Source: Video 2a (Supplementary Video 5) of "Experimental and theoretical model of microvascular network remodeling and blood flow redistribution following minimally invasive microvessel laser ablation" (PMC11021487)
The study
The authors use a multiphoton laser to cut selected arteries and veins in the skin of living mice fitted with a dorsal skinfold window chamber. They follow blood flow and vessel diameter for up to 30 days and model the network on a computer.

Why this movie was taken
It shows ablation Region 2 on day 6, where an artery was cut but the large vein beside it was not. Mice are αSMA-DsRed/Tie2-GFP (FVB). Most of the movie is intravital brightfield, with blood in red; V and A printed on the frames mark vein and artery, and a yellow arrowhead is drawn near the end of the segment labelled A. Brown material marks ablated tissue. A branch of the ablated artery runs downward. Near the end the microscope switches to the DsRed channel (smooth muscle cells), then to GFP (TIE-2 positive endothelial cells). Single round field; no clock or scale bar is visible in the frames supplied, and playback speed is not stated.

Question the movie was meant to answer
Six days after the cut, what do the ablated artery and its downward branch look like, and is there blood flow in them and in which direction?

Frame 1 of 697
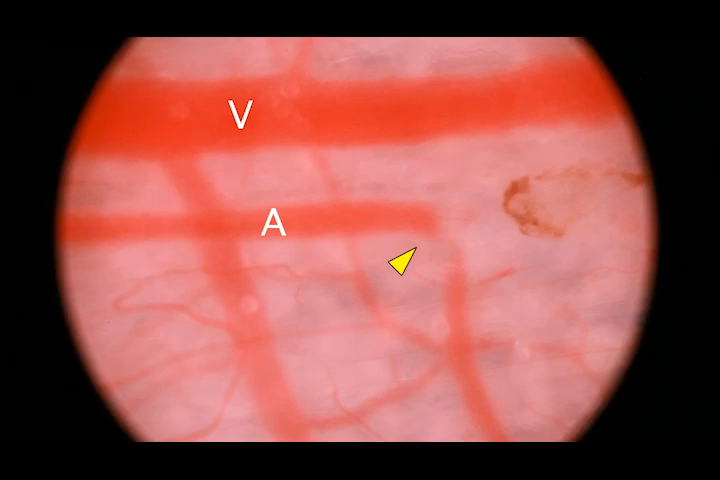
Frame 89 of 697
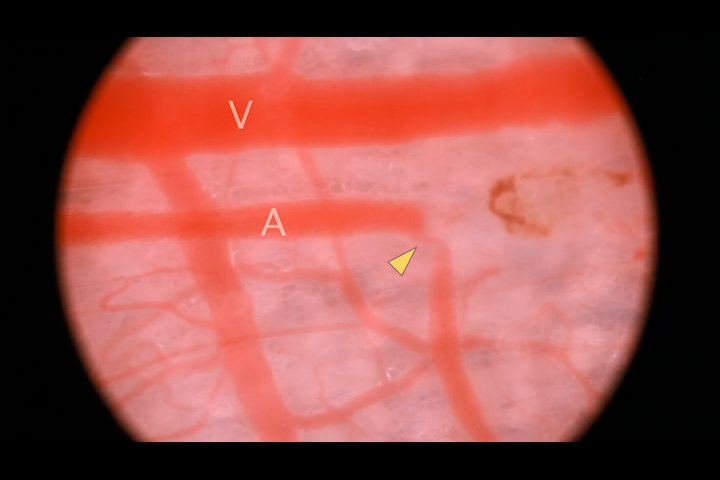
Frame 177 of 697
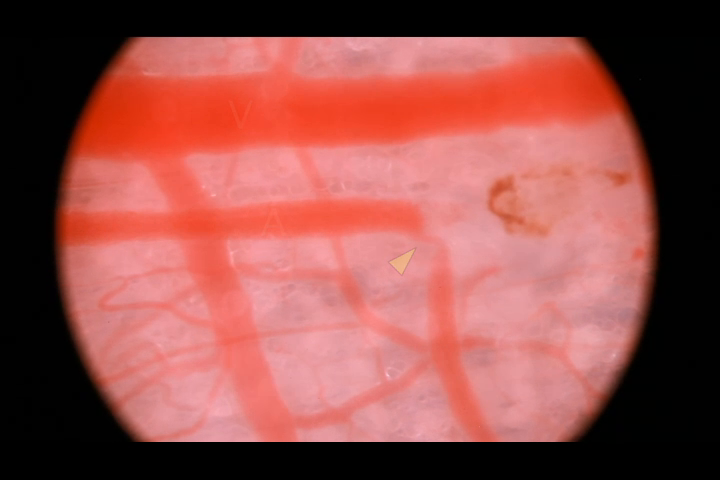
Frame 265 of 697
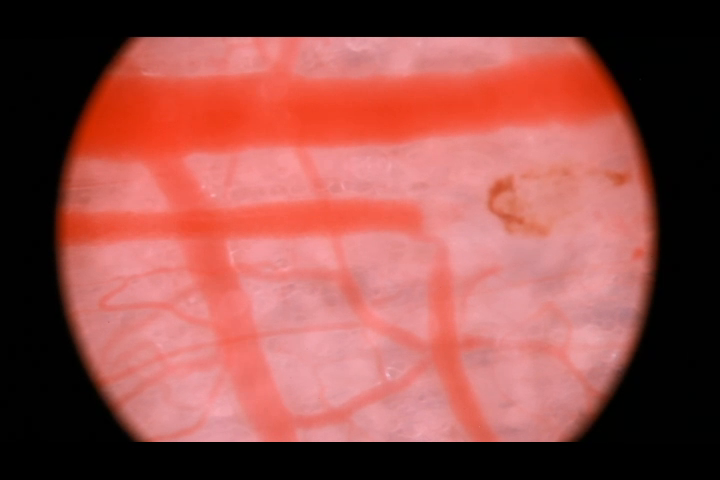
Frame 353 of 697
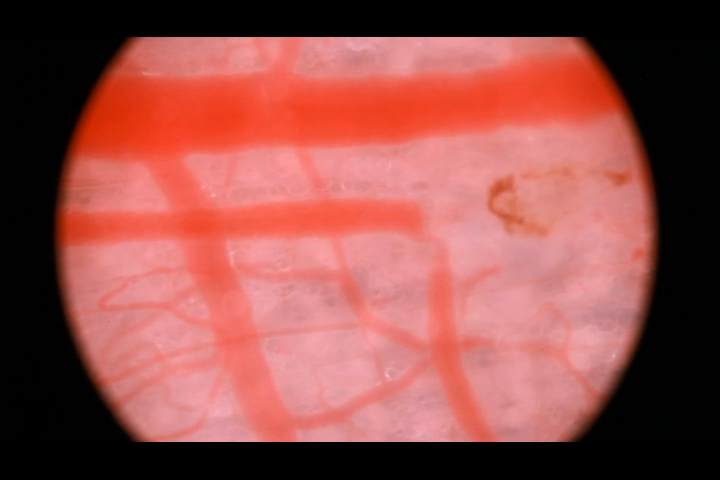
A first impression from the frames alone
The cut position fits a reversed branch feeding an artery that keeps its original direction; reversal of both is hard to explain. My notes inferred that the artery also reversed, because it runs the same way as the vein and pairs usually run opposite ways. The anatomy argues against this. The cut lies just beyond the branch mouth. If blood had originally come toward the cut side, losing the segment beyond the branch should have left artery-to-branch flow going forward. Blood now enters from the branch and leaves away from the cut. The simplest explanation is that the supply originally came from the cut side, so the artery kept its direction and only the branch reversed. In that case this artery and vein ran the same way before injury, which is unusual. Otherwise a second loss of supply, such as another cut outside the field, reversed both. The flow directions come from streak motion recorded in the notes; the still sheets cannot show them.

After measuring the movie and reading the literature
Cut artery and its branch both run backward
In one mouse, six days after a skin artery was cut, blood entered it backward from a side branch and ran back toward its original source; because the paper says this artery originally flowed toward the cut, both vessels had reversed, not the branch alone.

An artery that loses the vessel beyond its last branch should simply send its blood into that branch. In the one day-6 movie of Region 2, from one mouse, the opposite happens. Blood climbs the upper part of the downward branch, passes the narrow junction and runs leftward through the artery labelled A, away from the cut. From moving streaks I measured -3.5 px per kept frame in the artery near the junction, -5.25 further left, and -7 (upward) in the branch. All lie far above shuffled-time nulls, with the same sign in 6 of 6 time blocks, while bare tissue gives nothing. Width squared times speed roughly agrees: branch 3390, artery 3360 near the junction and about 3830 further left. The lower branch could not be resolved. The vein runs leftward at its lower part, but its axis was unresolved.

The first reader's directions are therefore right; its conclusion is not. It proposed that supply had always come from the cut side, so that only the branch reversed. No pre-cut movie exists to measure, so the test rests on the paper. The paper says blood originally went left to right into segments 4, 6 and 9, and Fig. 7 draws those arrows with the vein opposed. Figs 1 and 5 place the cut at the downstream end of segment 4, just past branch 6. The two ran as an ordinary opposed pair, and share a direction on day 6 because the artery turned round. Late on day 30 the branch flows downward again in 5 of 6 blocks, as the Fig. 5 caption says. Early day 30 and day 23 gave no reliable direction.

The reader's logic did expose a difficulty: this cut alone should not reverse the parent artery. The authors' model, with all cuts applied, keeps forward flow in the trunk and downward branch (Fig. 9b). Matching those model segments to vessels 4 and 6 is my reading of the diagram, and the model's edge pressures are estimates. A drop in inlet pressure is the likeliest cause: segments 2 and 4 narrowed and slowed early, and 4 is dim on day 2. Against a lasting block, both carried flow just after ablation and on day 14. The cause remains untested.

How much is new? The paper reports reversal in branch 6, arcade feeding of 2, 4, 6 and 9, and a caption saying flow in 'this artery' reversed. Explicit reversal of segment 4 and its mismatch with the model were not found in what I read; Figs 3, 4, 6, 8 and MOESM14 were not opened. The score is low: directions confirmed, preferred explanation wrong, answer largely in print.

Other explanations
1) First reader: supply came from the cut side, the artery kept its direction and only the branch reversed. Contradicted by text, Fig. 7a and Fig. 5: 0.04. 2) Aliasing or drift gives a false direction: three lags fitted together, time shuffling and tissue control null; the supplement caption also says reversed: 0.02. 3) Movie mirrored: layout matches Fig. 1 panel 2: 0.01. 4) The Region 1 and 3 cuts as the whole cause: the Region 1 cut is on side branch #9, not the trunk, and the model with all cuts gives no reversal here, but that model's edge pressures are guesses, so it is weak evidence: 0.2. 5) Temporary upstream constriction or anaesthesia: compatible with the instability described on day 30; not tested: 0.25.

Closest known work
PMC11021487 (source, the only paper opened): same vessel, original direction, branch reversal and collateral cause. What is left: a measured direction and speed in parent #4, and the mismatch with Fig. 9b. Not opened, search openings only: PMC10775362 (preprint of the same study); PMC7067739 (rat pial collaterals after middle cerebral artery occlusion): occlusion and collateral supply, other organ; PMC6345695 (hamster skin-chamber arteriolar networks): geometry, no cut. Four searches showed no closer case, which is not proof of absence.

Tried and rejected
First kymographs were swamped by a start-up shift and the fading labels, so frames before 91 were dropped. Misplaced paths gave an apparently one-sided flow and a stagnant artery; the cross-profile in a check showed my coordinate error. A V-shaped streak pattern on day 23 lay on such a path and is not used. The caption's early backward flow on day 30 was not reproduced: early 2c gave no direction.

